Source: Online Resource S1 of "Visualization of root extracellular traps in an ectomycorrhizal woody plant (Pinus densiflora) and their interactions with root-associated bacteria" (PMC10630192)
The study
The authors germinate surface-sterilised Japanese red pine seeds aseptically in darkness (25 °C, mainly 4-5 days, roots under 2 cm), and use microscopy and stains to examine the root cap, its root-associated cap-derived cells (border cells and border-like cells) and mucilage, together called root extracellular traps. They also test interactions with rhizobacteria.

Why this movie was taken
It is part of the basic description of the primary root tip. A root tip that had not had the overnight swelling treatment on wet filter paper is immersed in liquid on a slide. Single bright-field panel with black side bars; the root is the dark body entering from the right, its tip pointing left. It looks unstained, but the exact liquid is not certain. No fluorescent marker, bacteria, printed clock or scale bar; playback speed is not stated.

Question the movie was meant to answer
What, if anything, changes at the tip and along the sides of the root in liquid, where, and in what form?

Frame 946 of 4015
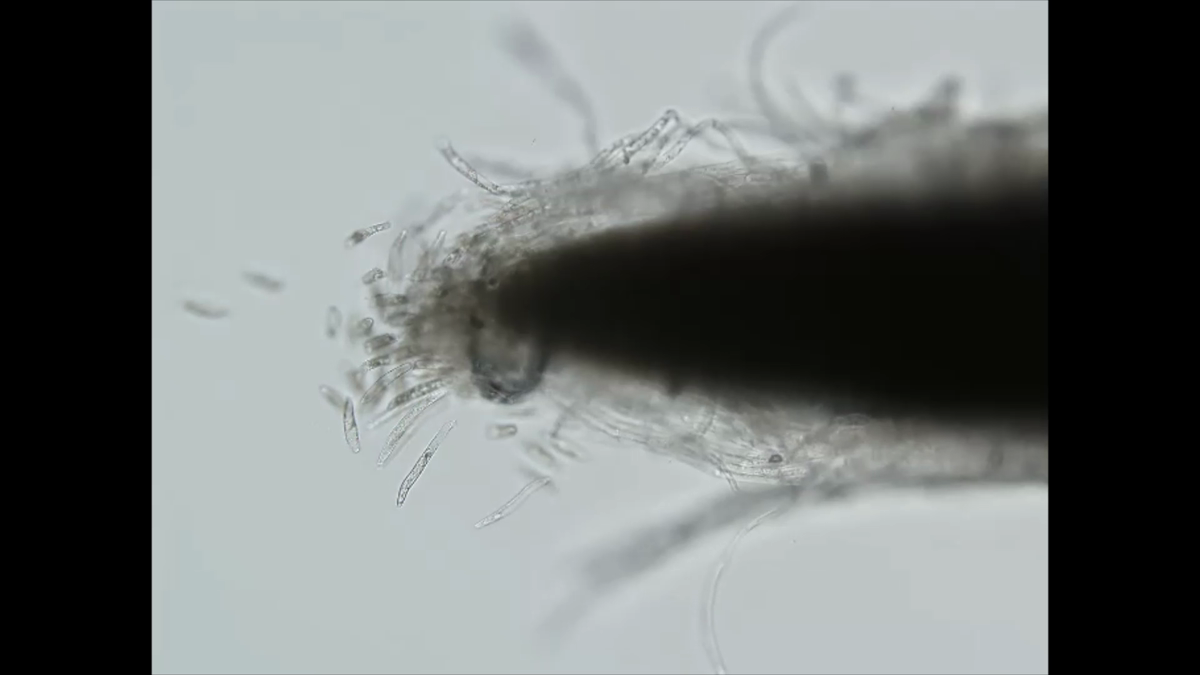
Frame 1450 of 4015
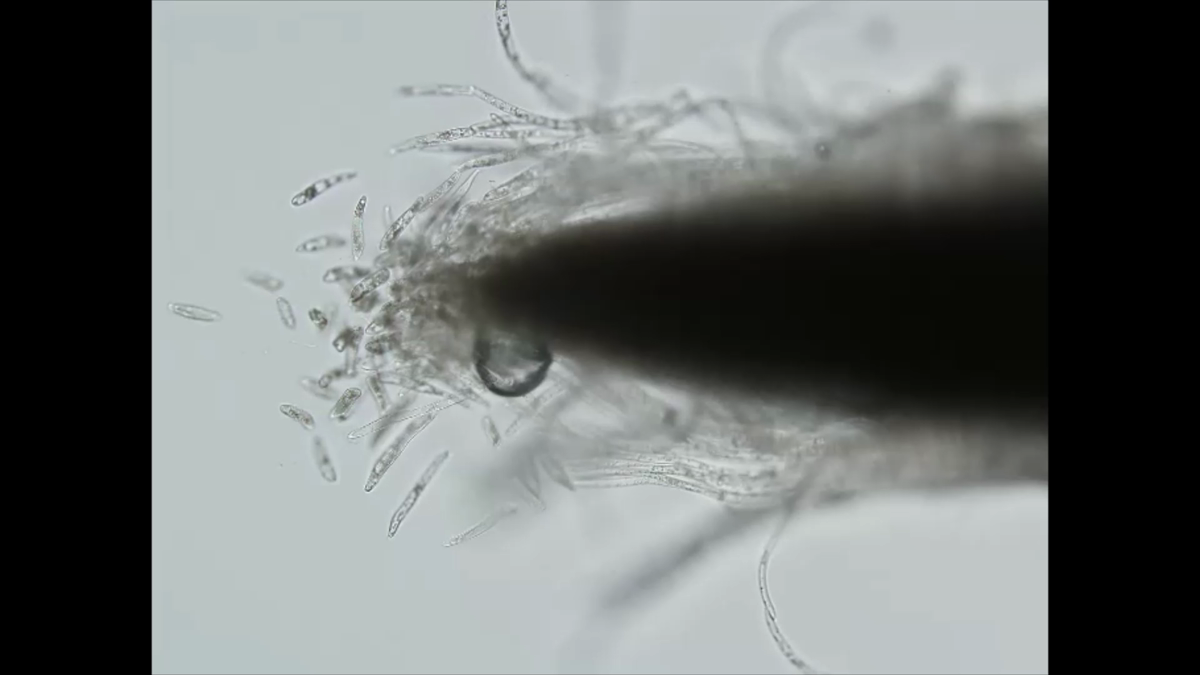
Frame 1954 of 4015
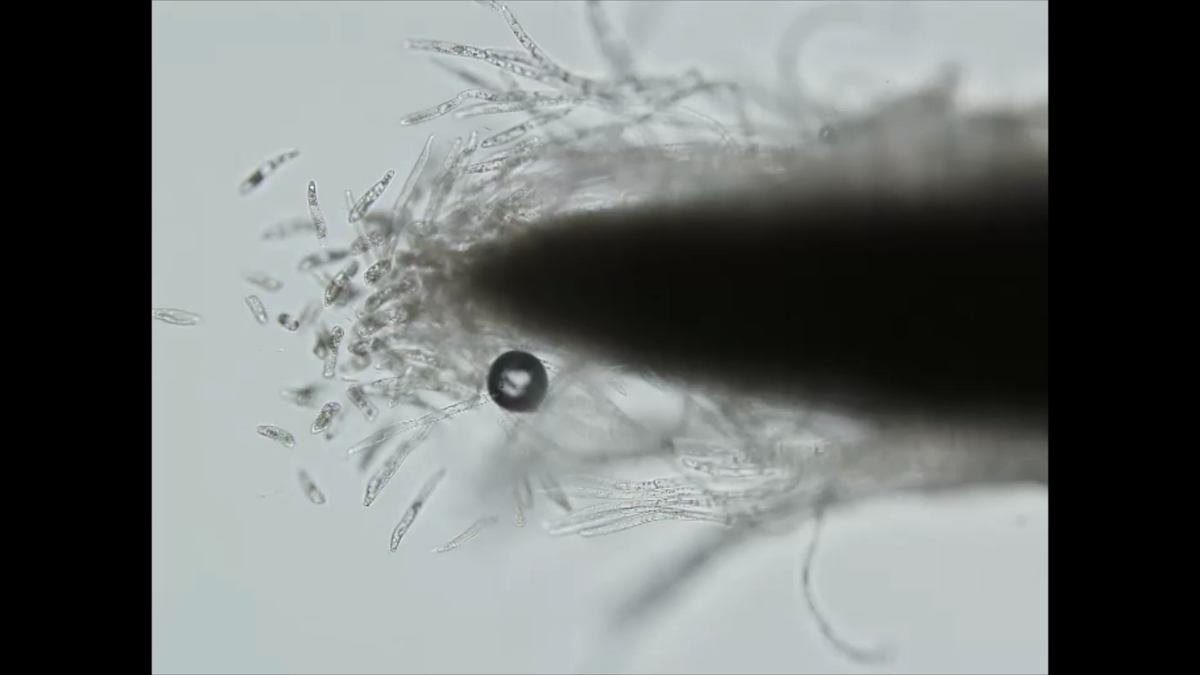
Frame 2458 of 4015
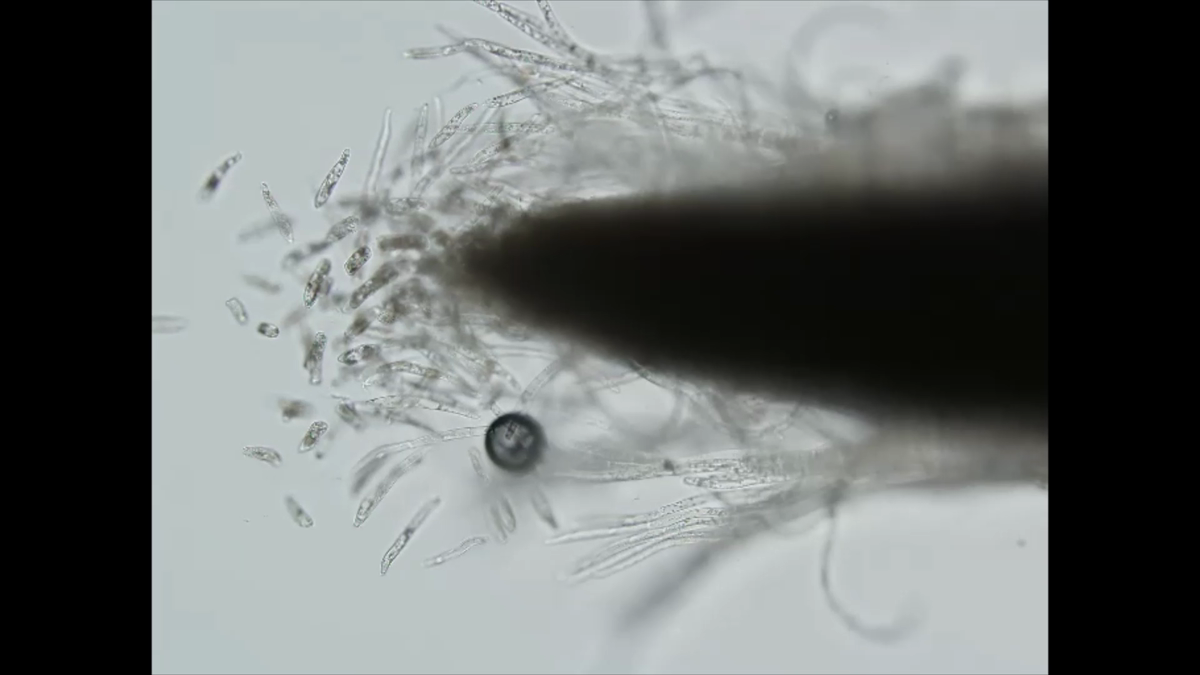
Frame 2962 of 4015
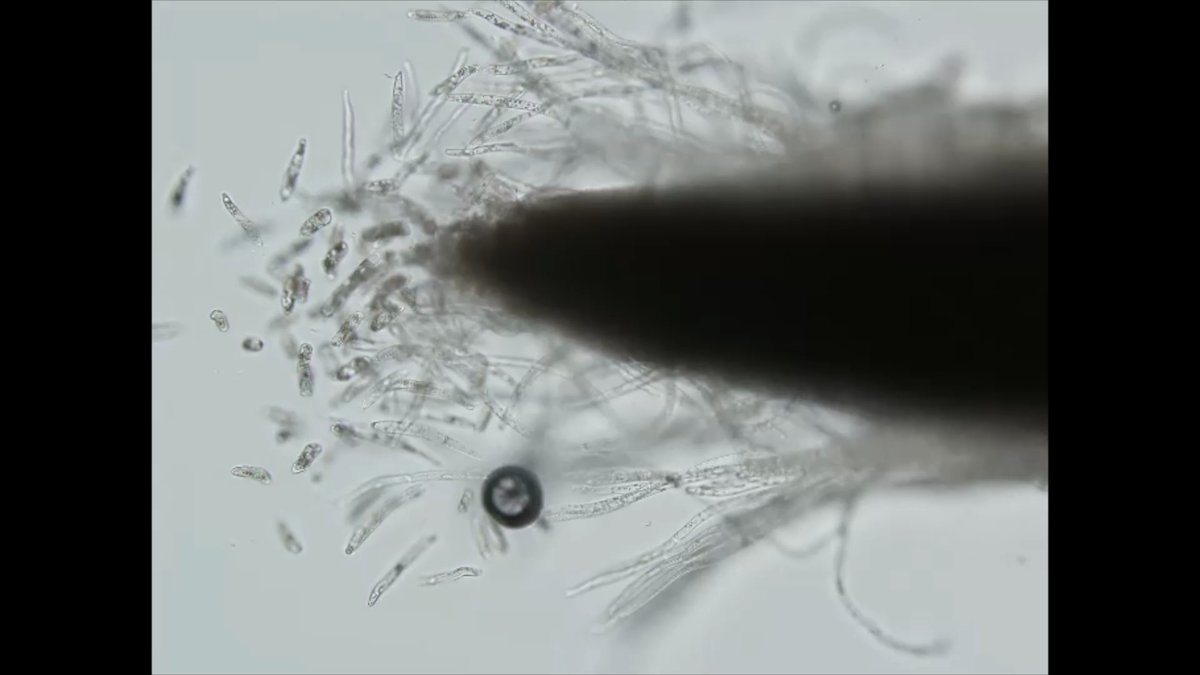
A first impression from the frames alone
A trackable node moves almost straight away from the flank and slows toward a plateau. Seen: a dark spot can be followed through most panels. It moves nearly perpendicular to the root, covering most of its path before about frame 2500 and very little after about frame 3200, with only a small shift along the root axis. Inference: this saturating path is what a swelling gel or a relaxing elastic strip would give, and a steady current would not. The node gives a natural displacement curve that could separate gel swelling from flow without a stain.

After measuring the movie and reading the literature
One cell joint slows; tip cells do not
When a dry pine root tip is flooded with water, a dark joint in one strip of cap cells moves straight out from the root and gradually slows, but four of four checked cells just below the tip keep their speed over the same frames, so this one path is not a swelling curve for the whole gel.

The tests that could name a cause (other osmotic or ionic strengths, cutting the strip, staining the mucilage, a known frame rate) cannot be run on this movie. What follows is one root.

The movie shows a pine root tip, not pre-swollen, flooded with sterile water (caption). Cap cells spread outward from tip and flanks. On the lower flank a dark node sits at a joint in a strip of border-like cells; the first reader proposed that its path is a natural gel-swelling curve.

The node is real. A centroid track follows one object from frame 925 to about 3100. It moves about 104 px away from the root with about 11 px of sideways range, 78% by frame 2500 and 95% by 3200. Slowing continues smoothly between refocus events and the root base hardly moves. Two other cells of the strip slow as well, so 3 of 3 strip markers agree. But there is no plateau: the node still moves about 1 px per 100 frames, or 2 relative to the receding root edge. It also passes through focus, and after about 3100-3200 the track follows a neighbouring corner of the joint.

The interpretation fails on its controls. A single relaxing gel should set a shared curve. Four of four border cells below the tip, with forward-backward errors of 2 px or less, hold or gain speed over the frames in which the strip slows 3-4-fold, and the bubble speeds up before slowing. An exponential (RMS 1.1 px) is beaten by a quadratic (0.7) and a logistic (0.6). Nor does slowing exclude flow: two of two specks in clear field also move away and slow, one from 5.6 to 2.3. They may lie in liquid or unseen mucilage.

The simplest account is local: the strip is attached on its right, proximal cells move less than the node, and the distal half bends down around the joint. Swelling as push and attachment as brake are inference. Against this, one cell above the tip slows too, the proximal cells slow abruptly near frame 2700, and a gel pocket under this strip would look the same.

The paper reports the expansion in words and stills, with no kinetics. Outward expansion of wetted plant mucilage seen in real time is known in Plantago seed. S2 has no equivalent node and its tip cluster speeds up. The result is minor: a warning against reading one marker as gel kinetics.

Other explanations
1. Swelling gel or relaxing elastic strip.
1a. One relaxation constant for the whole sheath (about 10%). For: outward, decelerating, exponential RMS 1.1 px. Against: 4 of 4 tip-side border cells do not share it; the bubble goes 1.0, 13.8, then 4.8 px/100 frames over 1600-3600; quadratic and logistic fit better.
1b. Local gel or elastic relaxation of this strip only (about 15%). For: 3 of 3 strip markers slow together. Against: early speed is flat with a bump, not steadily falling. Not separable here from attachment.
2. Decaying liquid motion or a wide invisible gel halo (about 15%). For: a speck in clear field below the flank (x about 1021) moves away, y 516 to 577, slowing 5.6 to 2.3 px/100 frames; a lower-left speck moves out at 6.2 to 4.3. So slowing does not exclude flow (2 of 2 specks slow). Against: both slow less than the node, and tip cells do not slow.
3. Bubble pushing or pulling the strip (about 5%). For: files reach the bubble late. Against: the node moves 4-6 px/100 frames while the bubble is nearly still (1250-1550), and slows while it accelerates.
4. Focus, stage or projection as sole cause (about 5%). Against: lower root edge at x=1000 stays 418-420 over 1219-3487; slowing persists between refocus events. For, in part: the node passes through focus, so some late slowing could be tilt.

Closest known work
PMC10630192 (source, opened): same movie and the same outward expansion, described without kinetics. PMC7366641 (opened, passages) is the nearest in kind: Plantago ovata seed mucilage expands directly outward on wetting, observed in real time, with layered swelling; same process type, but seed, stained, no cell strip. PMC7650559 (opened, passages): soybean border cells and mucilage in water; no expansion kinetics in the passages read. PMC7154840 (opened, passages): review of cap-cell release; no wetting kinetics in the passages read. PMC9583020 and PMC9947496: search abstracts only, not opened. Left as new: only a measured path of one strip and its contrast with four cells in one root.

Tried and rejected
A template tracker slipped 10-20 px off the node and gave a false flat plateau after 2850; replaced by the centroid track. The template tracker also slipped on the bubble (522 against 540 by circle fit near 3640); circle fit used. Forward-backward check: withdrawn for failing error or crops are the lower-flank file (8.7 and 12.1 px), hook tip (4.7 and 6.0; cross on background) and distal file before 2801 (6.4). The lower-file speed of 7-11 px/100 frames and the steeper tip-cell rise 2.6 to 7.5 were not so checked and are not used as evidence. A second dark spot at (776,456) in frame 918 is a different object that slows earlier, about 9 to 2 px/100 frames over 701-1261 (not forward-backward checked). S2 patches were partly unreliable. S3-S8 show isolated cells or bacteria by caption and were not opened.

